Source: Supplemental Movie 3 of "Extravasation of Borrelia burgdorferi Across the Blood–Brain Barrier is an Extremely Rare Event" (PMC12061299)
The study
The authors build 3D microvessels by lining a 150 µm channel in collagen I gel with human stem cell-derived endothelial cells, either non-tissue-specific (iEC) or brain-type (iBMEC, a blood-brain barrier model). They perfuse them with the Lyme disease bacterium B. burgdorferi (Bb) and film how the bacteria behave under flow.

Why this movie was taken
It is the iBMEC example of live perfusion. The vessel is untreated (no enzyme or TNF-α). Magenta: iBMECs stained with CellTracker deep red. Green: GFP-labelled Bb (strain B31-A3); the cell line also carries GFP-tagged ZO-1, a junction protein. Bb are perfused at 5 × 10^6 per mL and 1 dyne cm⁻², left to right. Single panel, focused on the equatorial plane, so the vessel walls appear as upper and lower edges, with lumen between and collagen matrix (ECM) outside. The clock runs 0 to 1 h over 121 frames (about 30 s apart, calculated). Scale bar 100 µm.

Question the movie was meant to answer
How do circulating Bb behave in a brain-type microvessel over an hour of flow, and do they interact with its wall?

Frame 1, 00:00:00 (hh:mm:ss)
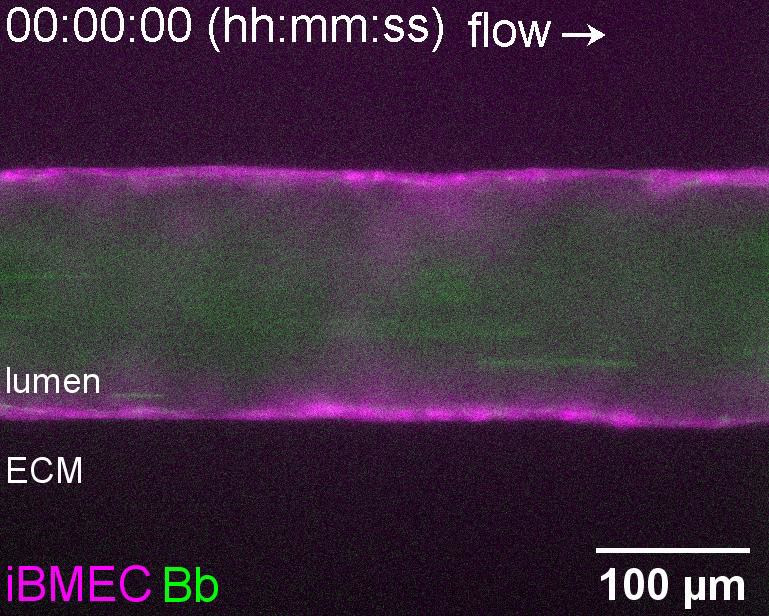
The brain-type endothelial cells form a single-layered tube in collagen, about 155 µm across here, and separate flowing medium from matrix. In brain endothelium, tight junctions, with ZO-1 as their scaffold, seal the gaps between cells and restrict passage, and shear acts on the luminal surface. *B. burgdorferi* is a thin spirochete, typically 10-20 µm long, driven by flagella enclosed in its periplasm. Other work shows that its surface adhesins can bind host ligands such as fibronectin and tether it to endothelium under flow. To leave a vessel, it must slow at the wall, hold on against drag and then cross. The experiment asks how far circulating bacteria get along that route within an hour.

At the start, the endothelium looks continuous along both edges, and the bacteria are being carried by the flow. They pass as streaks parallel to the vessel, much longer than a spirochete because they move during exposure. A streak well inside the lumen spans about 100 µm, while one near the lower wall spans about 35 µm, as expected if flow slows toward the wall. No arrested bacterium is evident on the wall or in the matrix. The diffuse luminal GFP probably combines out-of-focus bacteria with ZO-1 from endothelium above and below this plane.

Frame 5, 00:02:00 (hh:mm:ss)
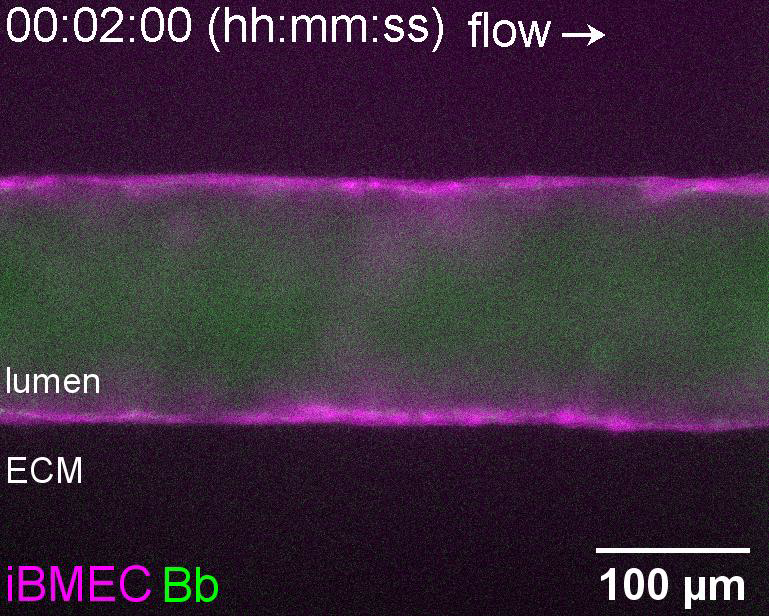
The bacteria are probably still passing through, but now too fast or too far out of focus to be resolved individually. The separate streaks of the first frame are gone by 30 s and none reappear, while the lumen keeps a diffuse, slightly stronger GFP haze. At the perfused density, this length of vessel should hold roughly 45-50 bacteria, and if flow had stopped, those in focus should appear as sharp spirochetes. A likely explanation is that flow was still building at the start and then reached its set speed, spreading each cell's light thinly; a change of focus or fewer arriving bacteria could also contribute.

The endothelium stays continuous along both edges, with no visible bacterium held on either one or in the matrix. A faint, out-of-focus spot in the downstream half of the lumen stays in place against the flow, so it probably lies on the wall above or below this plane. It could be an arrested bacterium or endothelial ZO-1.

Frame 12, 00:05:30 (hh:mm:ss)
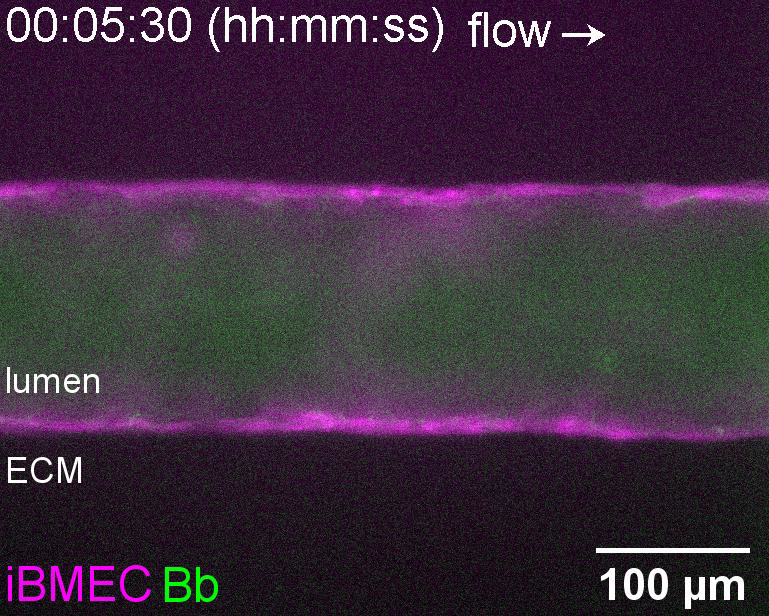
The endothelium is still holding as a continuous barrier, and bacterial capture, if any, is rare after more than five minutes of perfusion. Both edges stay intact, the vessel keeps its width, and no spirochete appears in the matrix. The luminal GFP haze persists without resolved streaks, consistent with bacteria passing too fast to image individually, although it cannot separate them from out-of-focus ZO-1.

The spot in the downstream half of the lumen has now stayed for the whole interval and shifts across the field roughly with the vessel, which strengthens the case that it is attached to the wall. Its change from a faint ring to a tighter point is probably refocusing, because an endothelial feature upstream sharpens too. An arrested bacterium remains possible, but no spirochete shape or swimming is visible, and a junctional ZO-1 cluster would fit as well. A small pale point on the downstream part of the lower wall at 5:30 is equally ambiguous.

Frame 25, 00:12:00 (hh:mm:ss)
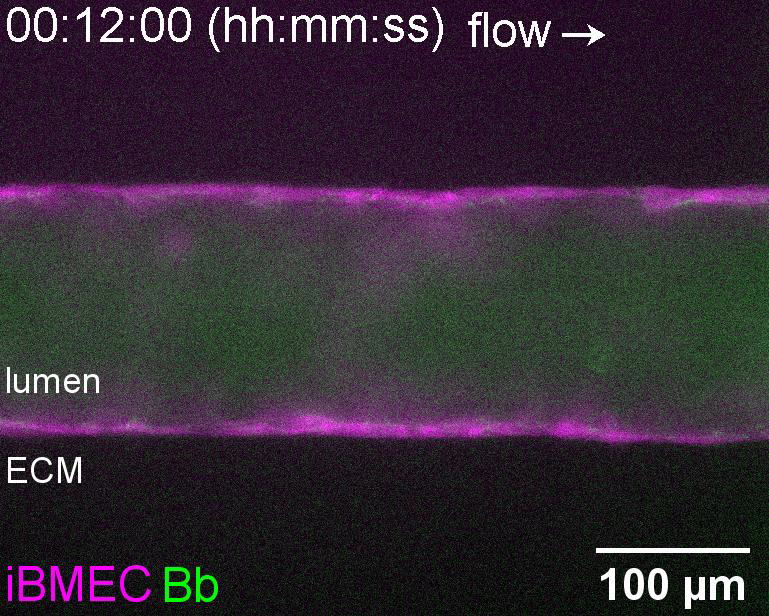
Capture remains rare at best. At the set shear and density, and assuming water-like viscosity, roughly 70,000-100,000 bacteria should have passed through this stretch in these 6.5 minutes (calculated, not counted). Yet neither in-focus wall gains a clear spirochete, and none appears in the matrix. Most bacteria travel away from the wall, and those beside it have very little time to form bonds before drag carries them on. The focal plane samples only two strips of endothelium, so attachment above or below it could be missed.

The endothelium keeps its width and continuity, with no visible gap. The downstream spot still holds its place against the flow, as a faint ring with a central point, with no clear crawling or detachment; an arrested bacterium and ZO-1 both remain possible. The GFP points on the downstream part of the lower wall are still there, within about 2 µm of where they lay at 5:30, and others hold position along both walls. Such regularly spaced, stationary points more likely mark ZO-1 at endothelial junctions than bacteria held there.

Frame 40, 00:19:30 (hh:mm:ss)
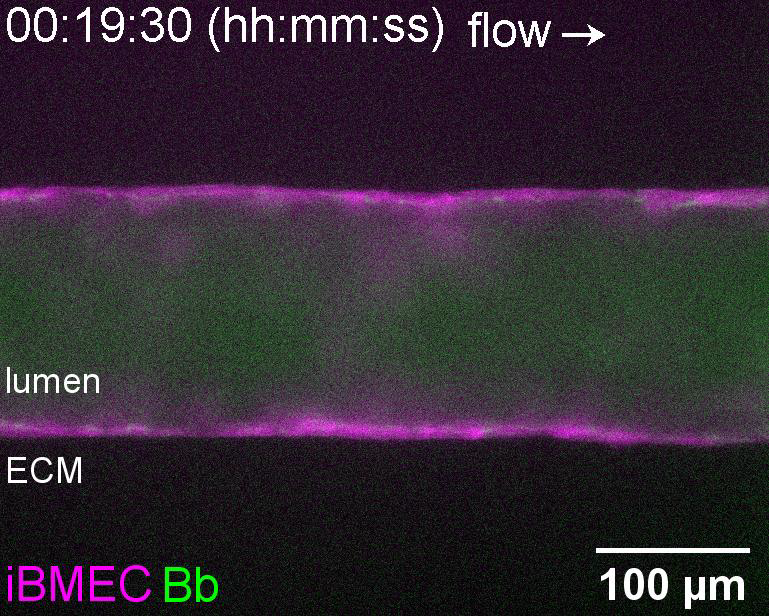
The untreated brain-type endothelium still shows no lasting capture of bacteria. Both edges remain continuous, the vessel keeps its width, and no spirochete is evident on the in-focus walls or in the matrix. This does not exclude brief contact: in live mouse venules, about 99% of *B. burgdorferi* interactions with the wall are brief tethers or drags, and only about 1% are stationary adhesions (PMC2542414). At one frame every 30 s, such encounters would be largely missed, so the movie mainly argues against bonds that last from frame to frame.

The small pale stretches on both edges keep their positions along the endothelium to within a few micrometres, which fits ZO-1 at stable junctions better than bacteria creeping or being dragged. The downstream spot spreads into a wider, dimmer ring and is barely visible by 19:30. It also shifts by roughly 6 µm toward the vessel axis while keeping its place along the flow, so whatever carries it may be moving slowly around the wall and out of focus. Slow endothelial movement or a creeping bacterium would fit; no departure is seen.

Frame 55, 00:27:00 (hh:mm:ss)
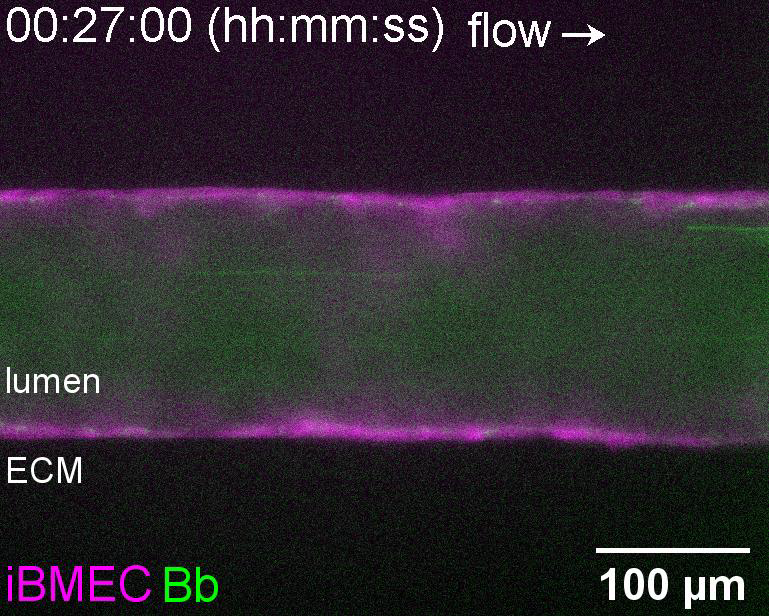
Individual bacteria come back into view because flow past the brain-type endothelium probably slackens, though unsteadily. At 24:00 a bright GFP band runs along the whole visible length of the vessel near its axis, in one frame only. About 16 µm wide, it is far too broad for one in-focus spirochete, so it is probably a clump of bacteria or fluorescent debris swept past. At 25:00 the bacteria are drawn out only into streaks of about 50-140 µm, 13-20 µm inside the upper wall. A blurred disc about 15 µm across then lies 11 µm inside the lower wall. That bacterium barely moved during the exposure but is gone by 25:30; it may have touched endothelium out of focus or only drifted in the slow layer beside it. Long streaks cross at 25:30, haze dominates at 26:00, and two streaks parallel to the flow return at 27:00: one at least 50 µm long about 15 µm inside the upper wall, and a fainter one nearly 140 µm long about 45 µm inside it. A driving pressure that falls and recovers in pulses would explain this.

Both edges remain continuous, their junction-like points hold position, and no spirochete stays on the in-focus walls or enters the matrix. The downstream spot is last discernible at 24:00 and can no longer be followed.

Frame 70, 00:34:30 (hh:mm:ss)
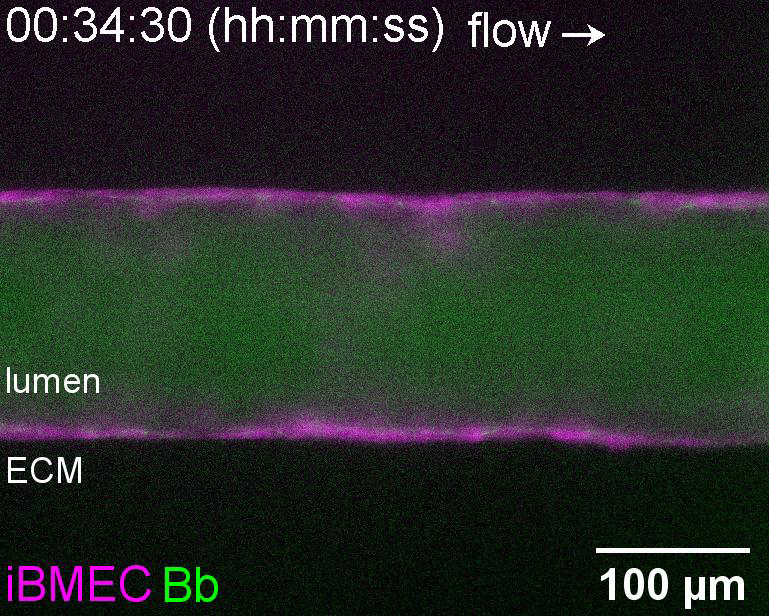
The bacteria slow down again and are then swept along faster, yet the endothelium captures none that can be recognised. After haze at 27:30, several cross as streaks at 28:00, and by 29:30 the streaks shorten: one about 50 µm from the upper wall spans roughly 60 µm, against nearly 140 µm at a similar depth at 27:00. A blurred disc and a fainter ring then are probably nearly stationary, out-of-focus bacteria. Both are missing from the frames on either side, which excludes stable ZO-1. From 30:30 the haze dominates again, with a few streaks left at 31:00. The driving pressure probably fell and was restored, perhaps by refilling the reservoir.

This supports the view that fast flow blurs bacteria into haze. Speed alone should not change how much light the bacteria give in total, however, and luminal GFP falls by about a fifth from 27:00 to 29:30, then rises by more than half by 34:30. Fewer bacteria were therefore probably in view during the slow phase, and a denser supply arrived after it. The matrix beside the vessel stays dark throughout. Slower flow should give adhesins more time to bind, but neither in-focus wall gains a spirochete; its junction-like pale stretches stay put.

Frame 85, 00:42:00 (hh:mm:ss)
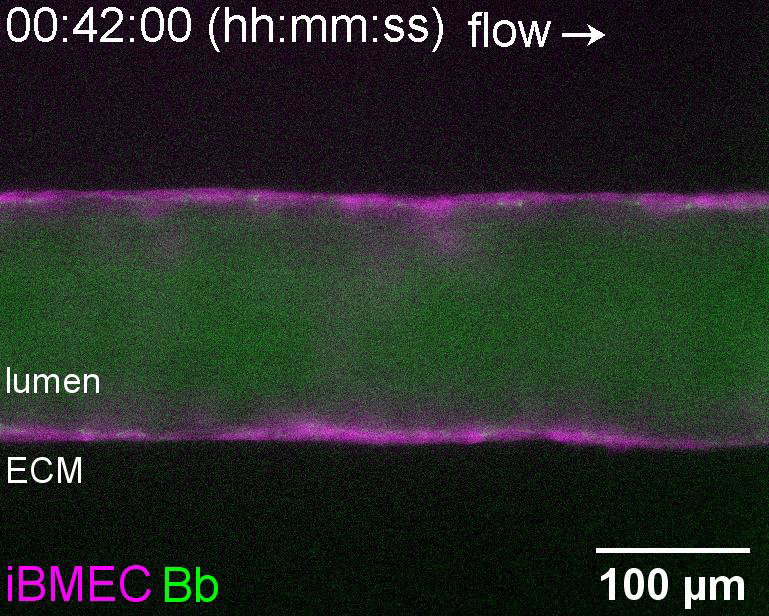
One bacterium probably slows or tethers briefly near the endothelium, while endothelial junctions nearby begin to shift. At 36:00 a round, blurred GFP disc roughly 15 µm across lies about 15 µm inside the upper wall, in the upstream half of the vessel. It is absent at 35:30 and at 36:30. Its round outline means that it barely moved during the exposure, although the lumen keeps the haze of fast flow, so this bacterium seems to have slowed on its own. The blur reflects defocus rather than cell length; at this distance from the upper edge the wall curves about 45 µm above and below the plane (calculated), and contact with it is possible but not resolved. A clump drifting past could look similar. A weak, reversible bond would explain such a short stay.

Just downstream of the thickest cell on the upper wall, two GFP points draw together. They lie about 23 µm apart at 36:30 and 13 µm apart at 42:00, mainly because the downstream one moves upstream against the flow at about 1 µm/min. Both sit on the luminal edge of the dye-filled wall and were there earlier, so they are probably ZO-1 at the two borders of one cell that is narrowing. A creeping bacterium is less likely. Other wall points stay nearly fixed. Nothing enters the matrix, and the endothelium stays continuous.

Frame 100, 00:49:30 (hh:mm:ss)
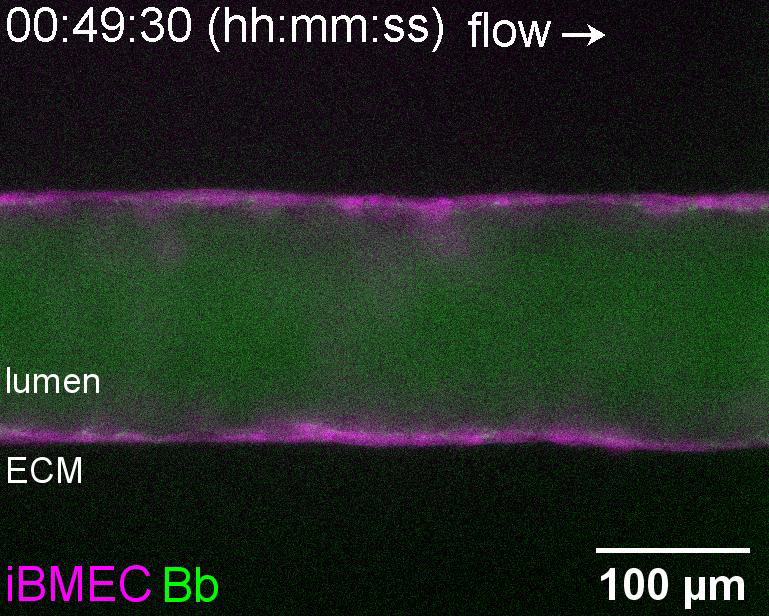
The untreated brain-type endothelium again gains no lasting bacteria, and swimming probably does little to bring them to it. At the set shear, assuming water-like viscosity, fluid moves at several millimetres per second along the vessel axis and about 0.1 mm/s just 1 µm from the wall. *B. burgdorferi* swims only a few micrometres per second in other studies, so a bacterium near the axis would cross this stretch in roughly 0.1 s and swim sideways by less than 1 µm. The persistent luminal haze without clear streaks fits such fast passage. No second event like the brief spot at 36:00 is evident, and no spirochete appears in the matrix.

The endothelium is remodelling at one place. The two converging ZO-1 points on the upper wall are about 10 µm apart by 48:30, and by 49:30 the downstream one has faded so that a single point remains. One cell has probably narrowed its luminal face until its borders nearly meet, or has moved out of this plane. In similar iBMEC microvessels most cells keep stable junctions, and cells undergoing apoptosis lose area while neighbours reorganise to keep the barrier sealed (PMC9636829). No gap opens here. The faint ring near the upper wall remains as a patch of endothelial dye in the same place, which fits an out-of-focus endothelial cell.

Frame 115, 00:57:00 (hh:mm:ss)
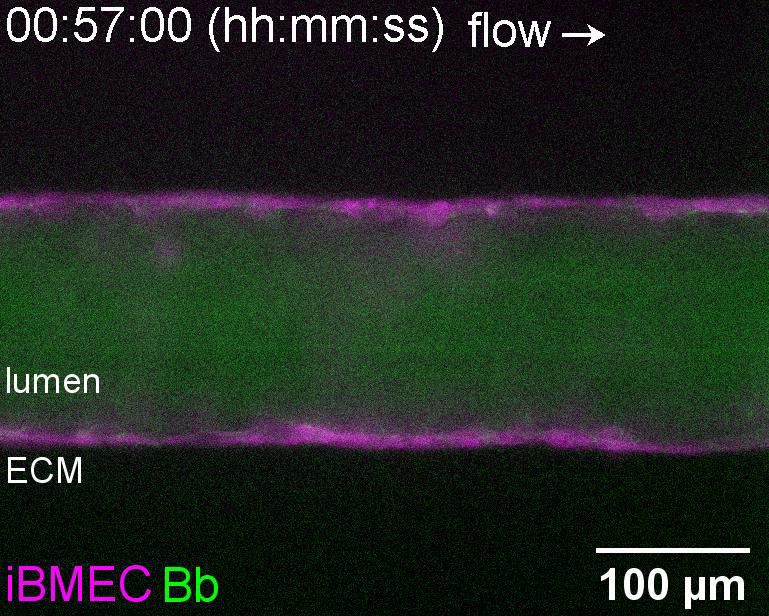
The brain-type endothelium is close to completing the hour without visibly holding or admitting a bacterium. The luminal haze persists, fitting continued fast transport, while both walls stay continuous and no spirochete appears in the matrix. The dark matrix argues against many bacteria escaping in this plane, but it does not test the barrier to small molecules, because the bacterial GFP is carried inside cells.

The main local change is endothelial. Where the two ZO-1 points came together on the upper wall, a dye-filled knob rises into the lumen from about 52:00 and persists, carrying the remaining GFP point and joined by a thin GFP line toward the thickest cell upstream. The narrowing that came first makes a real shape change more likely than refocusing alone: the cell probably drew in its borders and rounded up. Early extrusion of a dying cell would fit, because apoptotic iBMECs lose area in similar vessels whereas mitotic ones show no such loss before division (PMC9636829); nuclei and death markers are not shown, so this remains a guess. No bacterium is seen at this site, and nothing shows that bacteria caused the change. The compact dye-bearing patch farther upstream also holds its place, supporting its endothelial identity.

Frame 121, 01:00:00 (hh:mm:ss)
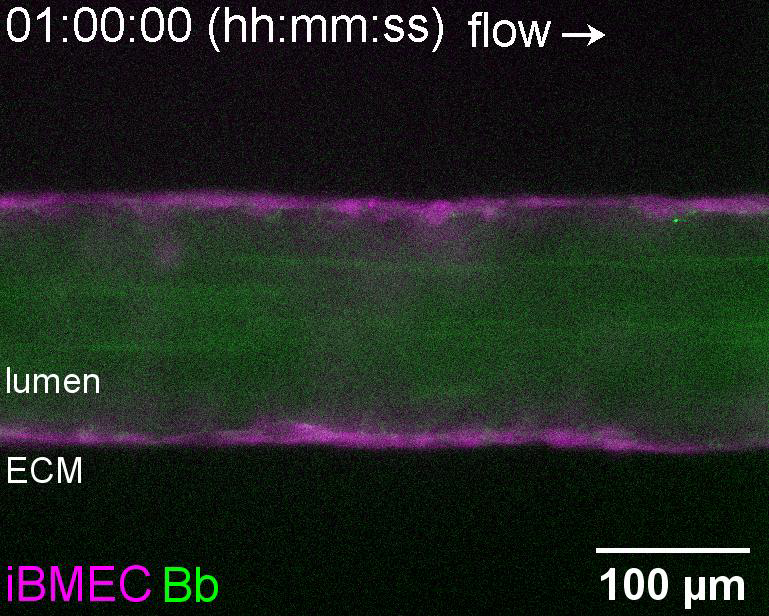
A bacterium has probably been caught on the brain-type endothelium, the first in this movie to hold at an in-focus wall from frame to frame. By 59:00 a sharp GFP point lies on the luminal side of the upper wall, far downstream; it is still there at 59:30. It sits within several micrometres of a ZO-1-like point that has marked the downstream margin of a thick cell for much of the hour. In mouse venules, about 70% of stationary *B. burgdorferi* adhesions are at endothelial junctions (PMC2408724). At 1:00:00 the bright point lies about 8 µm upstream, with a short, thin tail trailing downstream along the wall. Its sudden arrival, shift against the flow and lack of endothelial dye fit a spirochete better than ZO-1. The lit stretches overlap, so a body about 10 µm long could be pivoting or wriggling around its bond, with different parts coming into focus; crawling is also possible. Drag alone would push it downstream. In other work, bonds made by the adhesin BBK32 last longer as force rises, through fibronectin (PMC5431505).

Streaks also return clearly from about 57:30 as luminal GFP drops, so slower flow may have given bonds time to form. None is seen crossing; the endothelium stays continuous and the matrix clear, and the recording ends too early to show whether this bacterium detaches or crosses.

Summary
The brain-type endothelium forms a continuous tube separating flowing bacteria from collagen matrix. Flow is slowest at the wall, where adhesins can bind, but it carries most spirochetes along beyond their reach. Bacteria cross as streaks at 0:00 and then blur into a luminal haze, consistent with fast transport. A bright GFP band, probably a clump or debris, passes at 24:00. From 25:00 to 30:00 flow slackens unsteadily: streaks come and go, shortening to about 60 µm by 29:30, and two discs (25:00, 29:30) mark bacteria that barely moved during one exposure. By 30:30-34:30 the haze dominates again, so flow had probably recovered. At 36:00 another disc suggests one short-lived slowing or tether, gone 30 s later.

The vessel keeps its width and shows no visible gap. Most GFP points in its walls stay nearly fixed and fit junctional ZO-1. On the upper wall, however, two converge from about 23 to 10 µm apart between 36:30 and 48:30 and become one, and a dye-filled knob rises there from about 52:00: one cell has probably narrowed and rounded up. Streaks return clearly from about 57:30. From 59:00 a sharp GFP point, probably a spirochete, is held beside a junction on the upper wall, and its bright part has shifted about 8 µm upstream by 1:00:00. No bacterium is visible in the matrix.

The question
The movie answers this partly. It shows that circulating Bb mostly travel through without lasting contact with the walls in focus: streaks at 0:00, 25:00-30:00 and 57:30-1:00:00 run along the flow. Interaction is rare: possible brief slowing near the wall at 25:00 and 36:00, and one probable arrest from 59:00 to 1:00:00. The arrest is the better evidence, but its spirochete shape is only partly resolved. Nothing visibly crosses the endothelium. Contacts shorter than 30 s and attachment outside this plane could be missed, and the last arrest is followed for only a minute. One vessel cannot show whether brain-type endothelium differs from iEC.

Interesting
1. The held GFP point moves against the flow, close to a lasting ZO-1 point. The bacterium could be crawling by flagellar motility or pivoting around an adhesive bond, perhaps at a junction, where most stationary adhesions occur in mouse venules (PMC2408724). Confidence is moderate that it is a bacterium, low for the mechanism. Faster, high-magnification imaging of motile, nonmotile and BBK32-deficient strains would test this.

2. The arrest follows the return of streaks. Slower flow might lengthen contact and favour bonding, but no lasting arrest was recognised during the slowdown at 25:00-30:00, so confidence is low. Stepped shear, with tracer beads measuring speed and many vessels scored, would test it.

3. Luminal GFP does not climb steadily. It declines slowly from 0:30, dips to its lowest at 29:30, rebounds by 34:30 to about its early level and falls again after 57:00. The lumen looks greener late mainly because the endothelial dye signal there halves over the hour. The dip and rebound are fairly certain; a changing supply of bacteria is the likely cause, with fading ZO-1 adding to the slow decline. Inlet and effluent counts, recorded flow rate and a bacteria-free ZO-1 control would separate these.

4. The narrowing cell that becomes a luminal knob could be extruding, rounding for division or moving out of plane. Confidence is fairly high that the junction points converge, low for the cause; nothing links it to bacteria. Z-stacks with nuclear and caspase reporters, with and without Bb, would test it.

